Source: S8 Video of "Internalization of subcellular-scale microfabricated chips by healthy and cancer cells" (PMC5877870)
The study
The authors make micron-scale silicon-based test chips ("tags": two stacked aluminium spiral coils encased in silicon oxide, about 1.5 µm thick, with lateral sizes of 12 × 12, 9 × 15, 9 × 18 or 9 × 21 µm). They add them, without lipofection or surface functionalization, to several cancer cell lines and normal skin fibroblasts, and follow the interaction of cells and tags and the state of the cells. The tags are not functional devices.

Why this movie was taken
It is the longer recording of the breast cancer line, MCF-7 (human), cultured with tags in a glass-bottomed chambered dish at 37°C and 5% CO2, at roughly one tag per five cells. Single-panel bright-field time-lapse on a Nikon spinning/scanning disk confocal microscope; greyscale, no fluorescent marker. 329 frames covering about 10 h; the frame interval is not stated (about 1.8 min if evenly spaced). No clock or scale bar is visible; the tag sizes in this field are not stated.

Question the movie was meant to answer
How do the cells behave over several hours in the presence of the tags, and what happens to the tags and to any cells associated with them?

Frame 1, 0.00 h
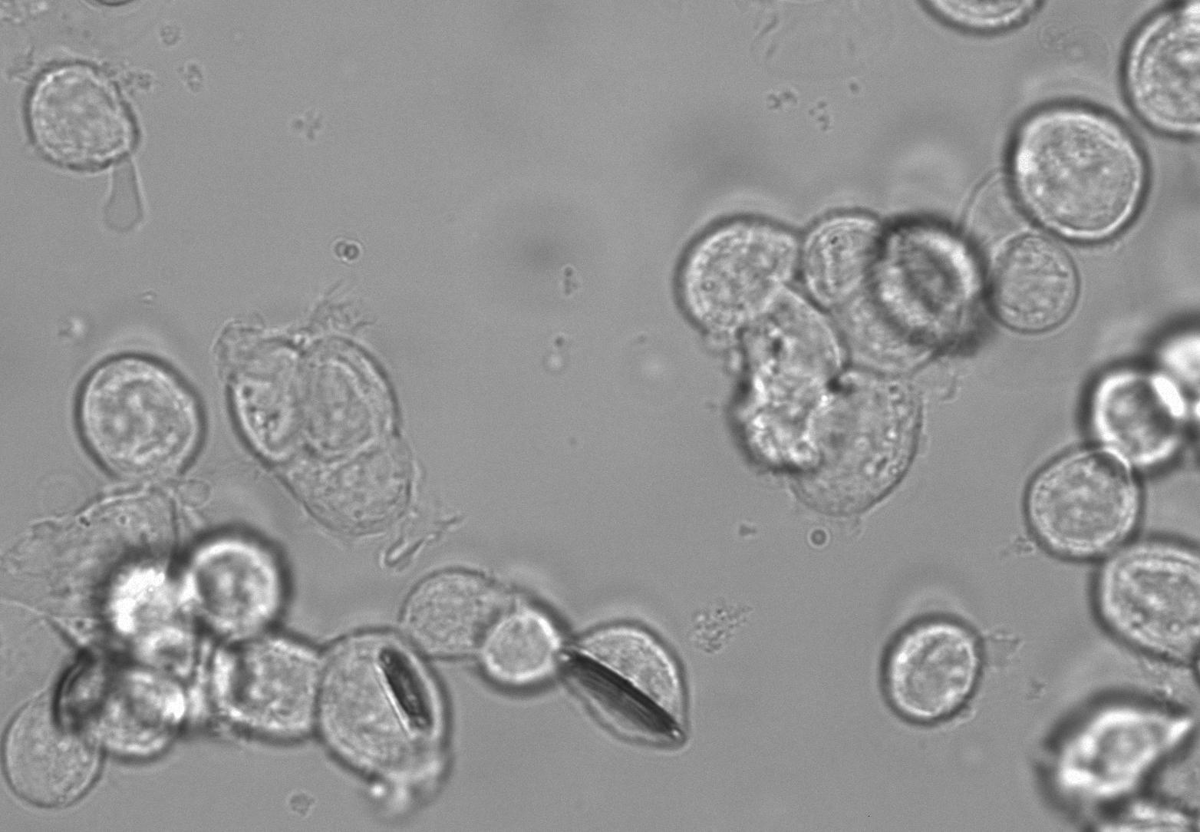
MCF-7 cells are epithelial breast cancer cells that normally settle onto glass through integrins, spread with actin-driven lamellipodia and join neighbours through E-cadherin into cohesive islands. Here they share the dish with rigid, uncoated tags about as long as a cell is wide, far larger than anything endocytosed through coated pits. Taking one in would need the actin cortex to push membrane around it, as in phagocytosis or macropinocytosis, and the movie tests whether cells carrying such a load stay attached, move, divide or die.

At the start, most cells are still round and weakly spread, singly or in small piled clusters, probably because they were plated recently. A few have begun to adhere: the group of three left of centre has thin, ruffled margins, and a flat lamella spreads beside the lower-left cluster. Cell–tag contact is already established. One cell in the lower chain has a short, dark tag seen nearly edge-on within its outline. Further along, another cell is drawn into a pointed shape along a longer tag, suggesting membrane and cortex stretched over a stiff bar. A blurred, dark-rimmed round body on the central cluster and a dark crescent in the lower-left pile are probably two more tags, held above the focal plane by cells that have not flattened. Bright-field alone cannot separate engulfment from a tag lying against the surface. Some cells carry smooth, clear protrusions, probably blebs, where membrane has detached from the cortex; these alone do not indicate death.

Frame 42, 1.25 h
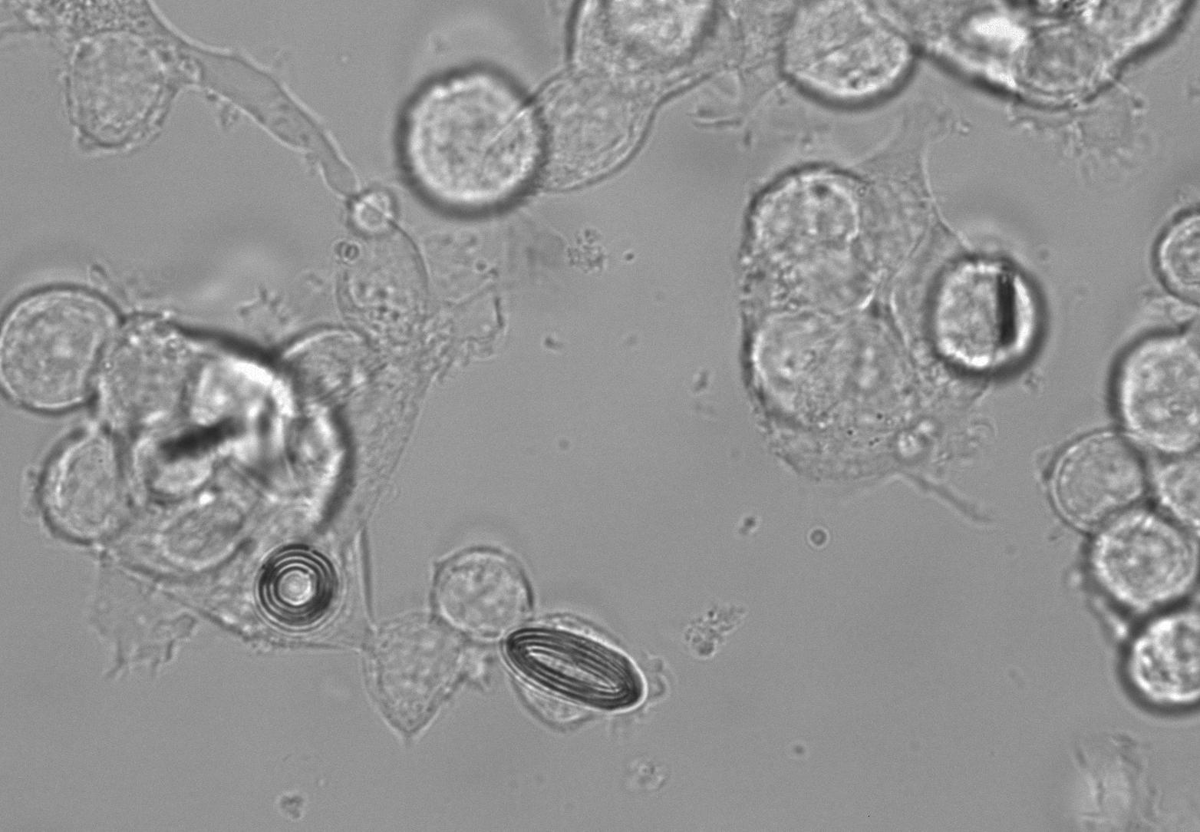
The MCF-7 cells are moving from loose attachment to spreading and island building, and they already pull apart contacts they have just made. The three-cell group joined the lower-left pile by about 0.6 h, and its margin sent out a broad lamella. That sheet reached a flat neighbour above by about 0.76 h, then a bow-edged gap opened between them. One arm snapped back by about 0.95 h, leaving the neighbour tied to the island by a long process, so this link is probably a stretched tether as much as a new protrusion. The central cluster smoothed its cell borders and spread a shared lamella, consistent with cadherin-mediated compaction.

The tag-carrying cells take part in this. In the lower chain, the round tag swung from edge-on to nearly face-on by 0.43 h, before its cell clearly flattened. Settling or cortical forces probably began the turn, and spreading then held the tag parallel to the glass. It stays surrounded by thin cytoplasm, which favours uptake without proving it. The long tag tilted later, after 0.6 h, still with its cell. Beside the central cluster, another tag keeps changing orientation with a cell that remains round, suggesting weak anchorage. A fourth tag, buried in the lower-left pile, shows as an edge-on bar by about 1.04 h. What is probably a fifth sits high on the flat cells above and leaves the field with them by about 1.07 h. No tagged cell visibly lyses or divides.

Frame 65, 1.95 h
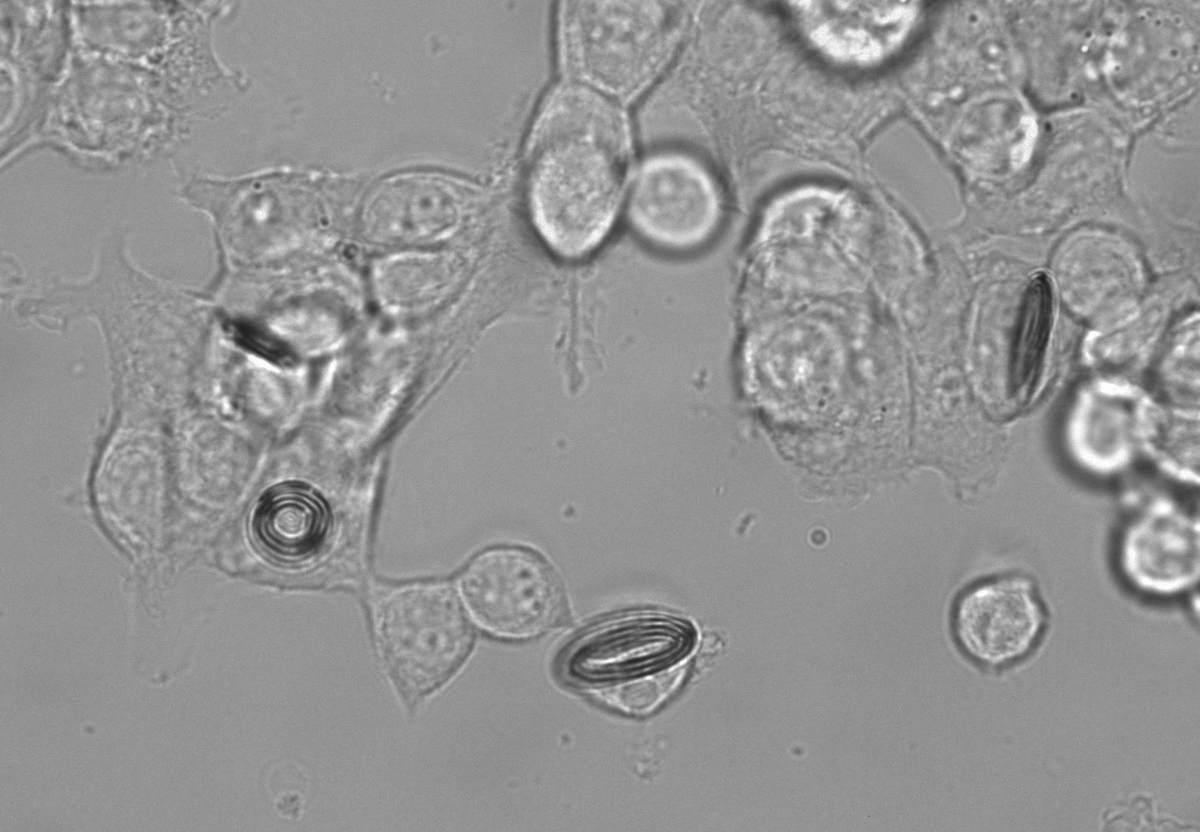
One untagged MCF-7 cell divides: the large round cell below the upper chain loses its smooth outline and blebs at 1.46 h, and by 1.49 h two smaller, bright cells sit side by side where it lay. Vigorous blebbing is common around cytokinesis, when the cortex contracts fastest. The thin oblique line seen across the mother continues into a flat neighbour's outline, so it was probably that cell's edge beneath, not a metaphase plate. One daughter then elongates against its neighbours while the other stays round. The population is therefore cycling near tags, but this does not yet show that a tagged cell can divide.

Spreading continues. Round cells on the lower-left island's flank flatten from about 1.6 h, exposing nuclei and nucleoli, probably as integrin adhesion and actin protrusion overcome cortical tension. One of them becomes a spindle, is held for a while only by a thin link, and leaves the island between about 1.77 and 1.89 h, so cohesion here is still loose. The long process reaching this island thinned to a thread and disappeared by 1.59 h.

The tagged cell beside the central cluster stayed round until about 1.8 h, then flattened by 1.92 h as its edge-on tag tilted, so its poor anchorage was only temporary. The long tag swings through horizontal within a thin rim of its still compact cell, probably turned by cortical forces. The round tag stays face-on.

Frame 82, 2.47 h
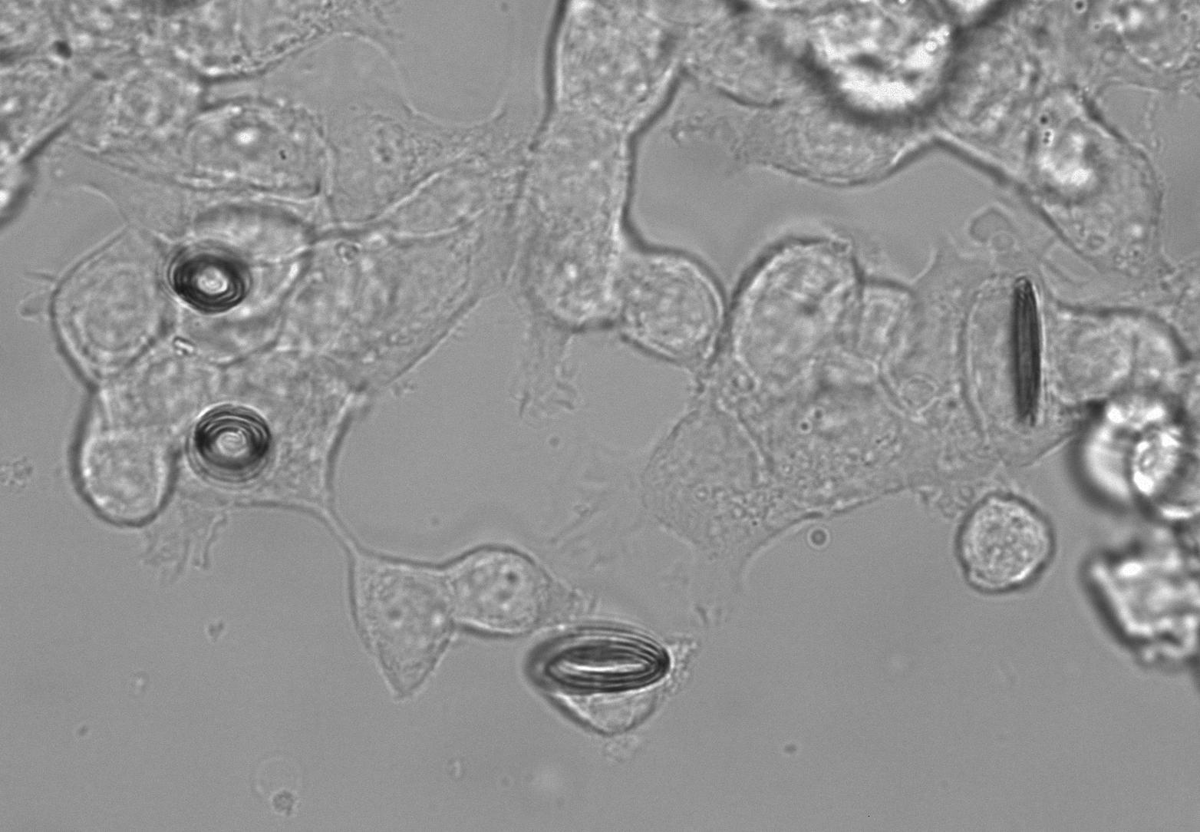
The islands now pull themselves inward as well as spread. The flank cells of the lower-left island kept a broad lamella and a trailing tail until about 2.29 h, then lost both by 2.38 h and rounded, leaving fine retraction fibres. Detached adhesions under actomyosin tension probably explain this speed. The round tag travels up and outward with the island, so it is mechanically coupled to its cells. The island's second tag rocks between edge-on and tilted, then turns nearly face-on during the retraction.

The central cluster flattens the other way, sending a wide lamella into open glass from about 2.2 h, while the round cell beside the upper chain spreads and reaches it.

Next to this cluster, the tag swings past vertical and back, ending edge-on although its cell remains spread. This weakens my earlier idea that spreading alone holds tags flat. The long tag turns with its compact cell, which still hasn't spread.

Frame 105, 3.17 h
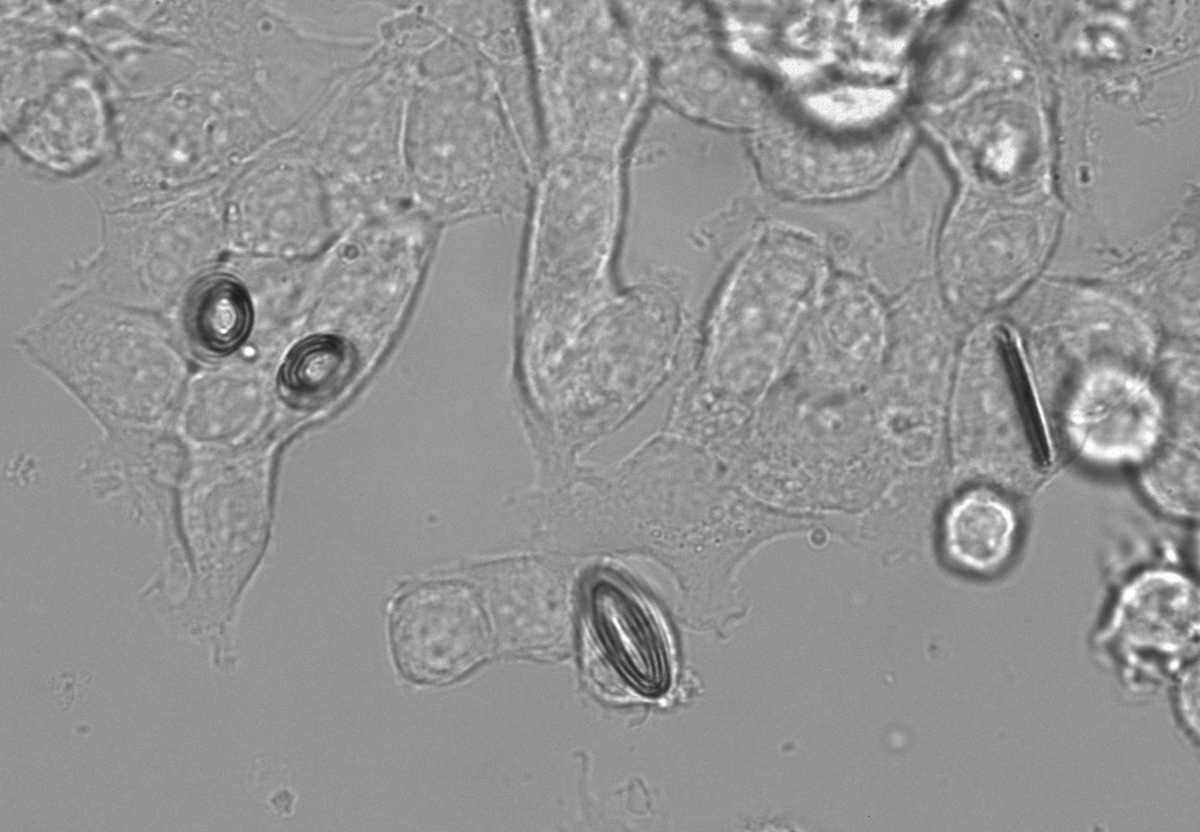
The MCF-7 islands are rearranging by pulling on and breaking weak links while forming new ones. The thread joining the lower-left island to the untagged pair thinned and was gone by about 2.8 h. The pair then shortened and packed against the long-tag cell, probably because adhesion there outlasted the stretched tether. The island's flank cell, rounded at 2.47 h, re-extended away from the island, so its retraction was reversible.

The island's outer edge drew into a smooth, taut line, suggesting an actomyosin cable, and its two tags came closer together. The upper one rocked to nearly edge-on by 2.8 h, then back.

The long tag swung about 45° by 2.59 h, before the tether broke, so release of that tension did not start the turn. It then steepened slowly.

An upper-right cell rounded up, moved down and met the edge-on tag's cell, leaving retraction fibres. That tag leaned as its cell was displaced. No tagged cell visibly divides or lyses.

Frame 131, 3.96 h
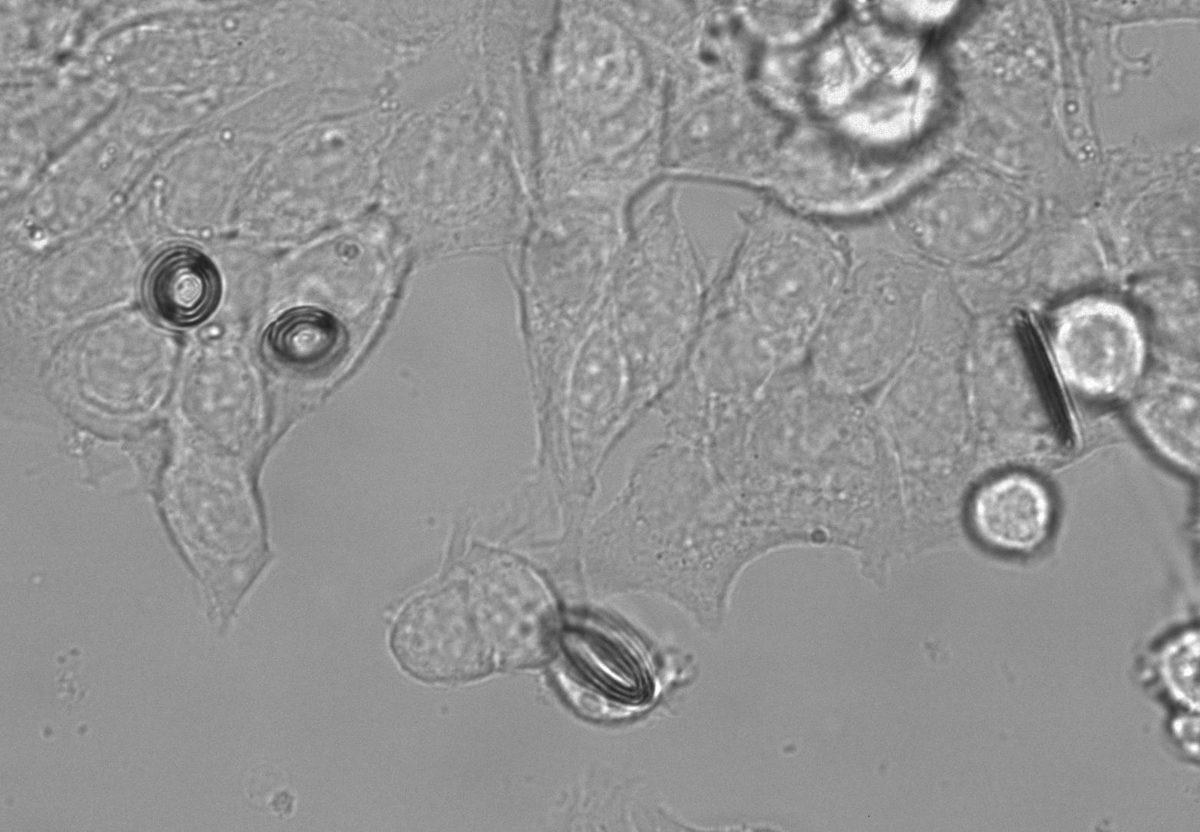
The MCF-7 islands are fusing into a flatter, more continuous sheet. Between 3.29 and 3.45 h the narrow cells above the edge-on tag lost their thick, taut borders and spread. The foot of the upper chain sends a thin process and fine threads to the untagged pair and the long-tag cell by about 3.3 h, linking this outlying group to the rest about half an hour after its tether to the lower-left island broke. The foot also meets the lamella of the central cluster, and by 3.96 h most of the gaps between them had closed. Actin protrusion and new cadherin contacts probably drive this; the scalloped free edge suggests contractile actin strung between anchored points.

Elsewhere contraction prevails. The lower-left island's flank cell drew in again by about 3.84 h. The untagged pair swings toward the chain's foot by about 3.7 h, then shortens into a dome against the still compact long-tag cell, leaving fine threads, while that tag reversed its steepening and turned back toward horizontal.

The lower-left island's upper tag is face-on from 3.29 h, while its neighbour narrows by 3.69 h and reopens, so local forces probably turn each one separately. The edge-on tag opens slightly, then leans back beside a neighbour that stays round. No tagged cell visibly divides or lyses.

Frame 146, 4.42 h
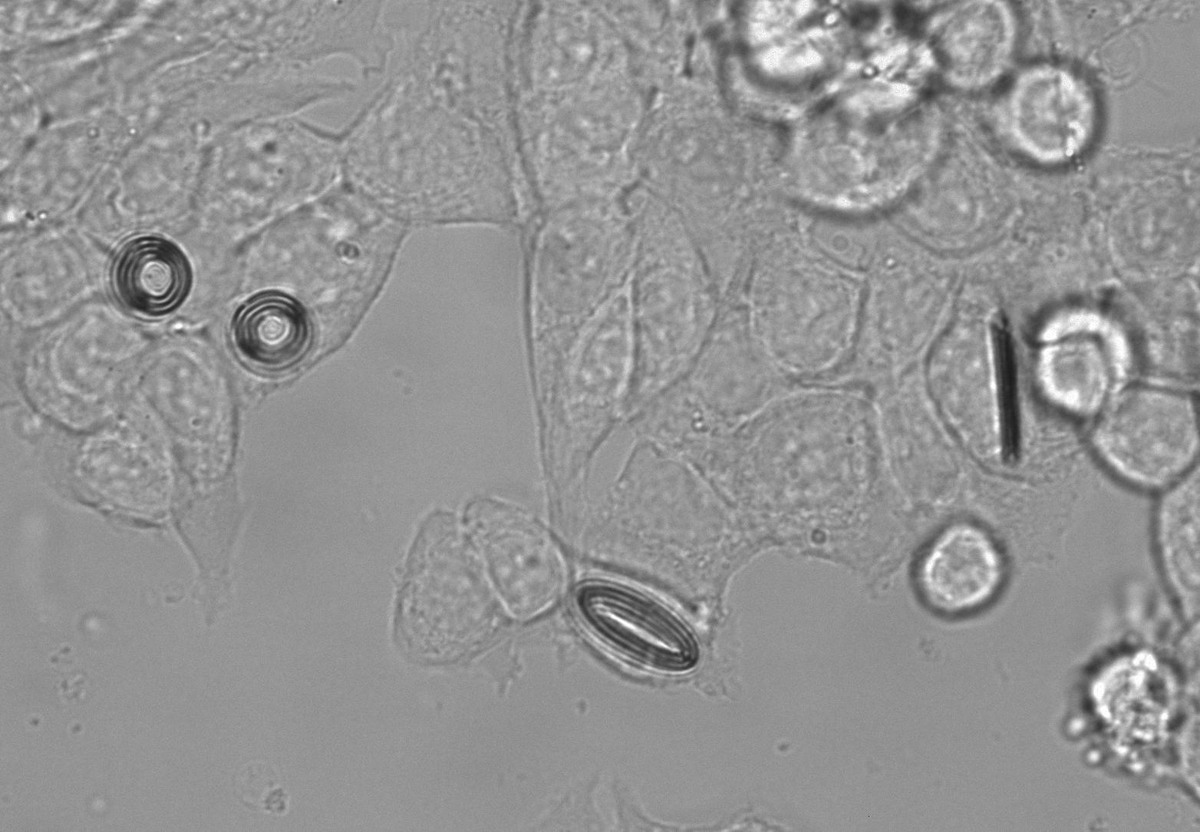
The MCF-7 sheet keeps sealing and spreading, while one untagged cell beside the upper-right pile divides. It rounds up by about 4.15 h with an oblique metaphase plate that is clear at 4.18–4.21 h. By 4.27 h two chromosome masses lie at opposite ends of the cell, a cleft is forming at 4.30 h, and two round daughters are distinct by 4.36 h. From a clear plate to two daughters thus takes about 0.2 h, a brisk, apparently normal mitosis within reach of the tags.

The gap between the upper chain and central cluster closes by about 4.21 h as its thick, taut border disappears, consistent with new cell contacts relieving line tension.

The untagged pair flattens again, exposing nuclei and a clear border, so its contraction was reversible. The long-tag cell finally loses its bright rim and puts out a small lamella as its tag turns further toward horizontal. Both lower-left tags are now face-on. The edge-on tag swings upright, although its cell spreads a granular lamella.

At the lower right, a rough, blebbing cell moves further into view with small bodies around it, possibly apoptotic; it shows no tag.

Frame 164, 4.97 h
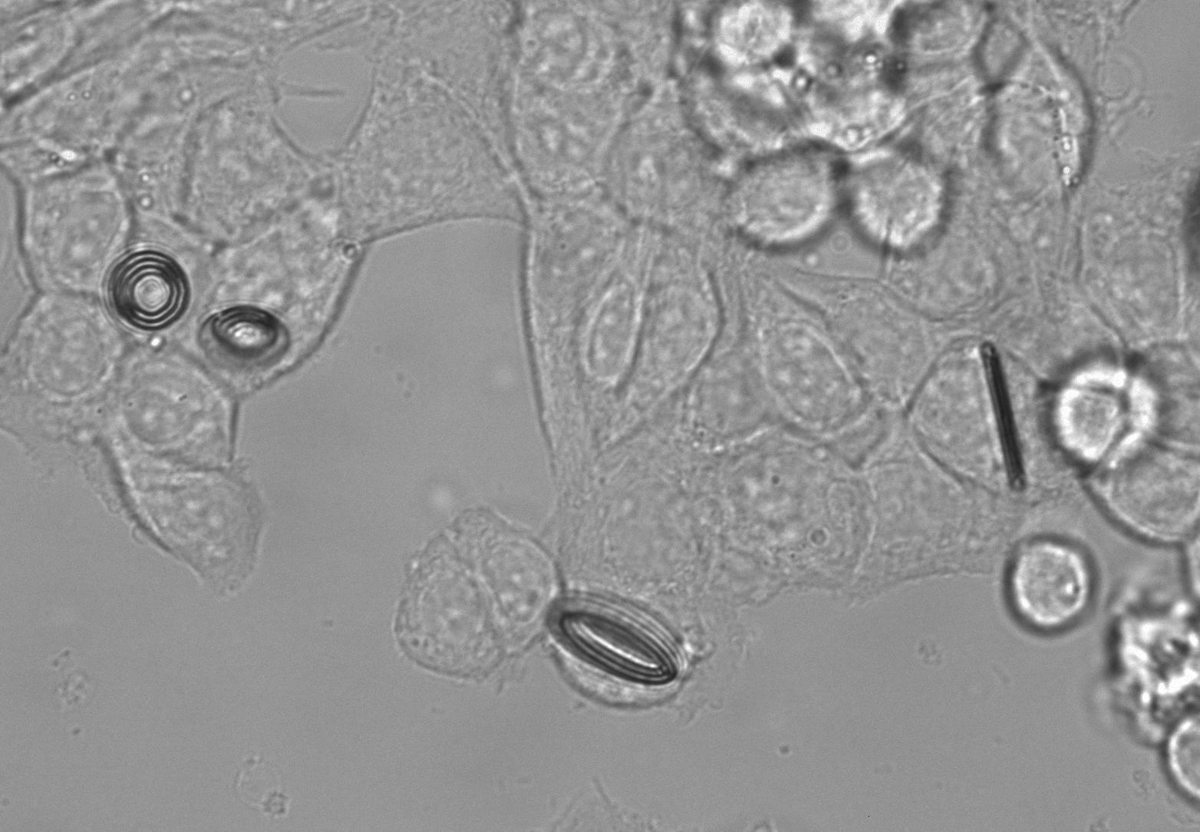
A second untagged MCF-7 cell by the upper-right pile now divides, within half an hour of the first. The large round cell at the pile's lower edge shows an upright metaphase plate at 4.51 h, two parallel chromosome masses at 4.66 h, a furrow at 4.70 h, and two round daughters by 4.76–4.79 h. A contractile actomyosin ring probably drives the pinching. Nearby, one of the daughters from the 4.30 h division becomes pointed and flattens, as expected when adhesion is rebuilt after mitosis.

The sheet keeps advancing: new lamella largely fills the notch beside the long-tag cell, and the lower-left island's tailed cell becomes a broad, outward-reaching lobe with a visible nucleus.

The island's right-hand tag turns from face-on to strongly tilted after 4.70 h while its neighbour stays flat, so spread cells still reorient their cargo locally. The long tag swings toward horizontal, then partly back. The edge-on tag opens slightly by 4.60 h, then closes and leans. No tagged cell visibly divides or lyses.

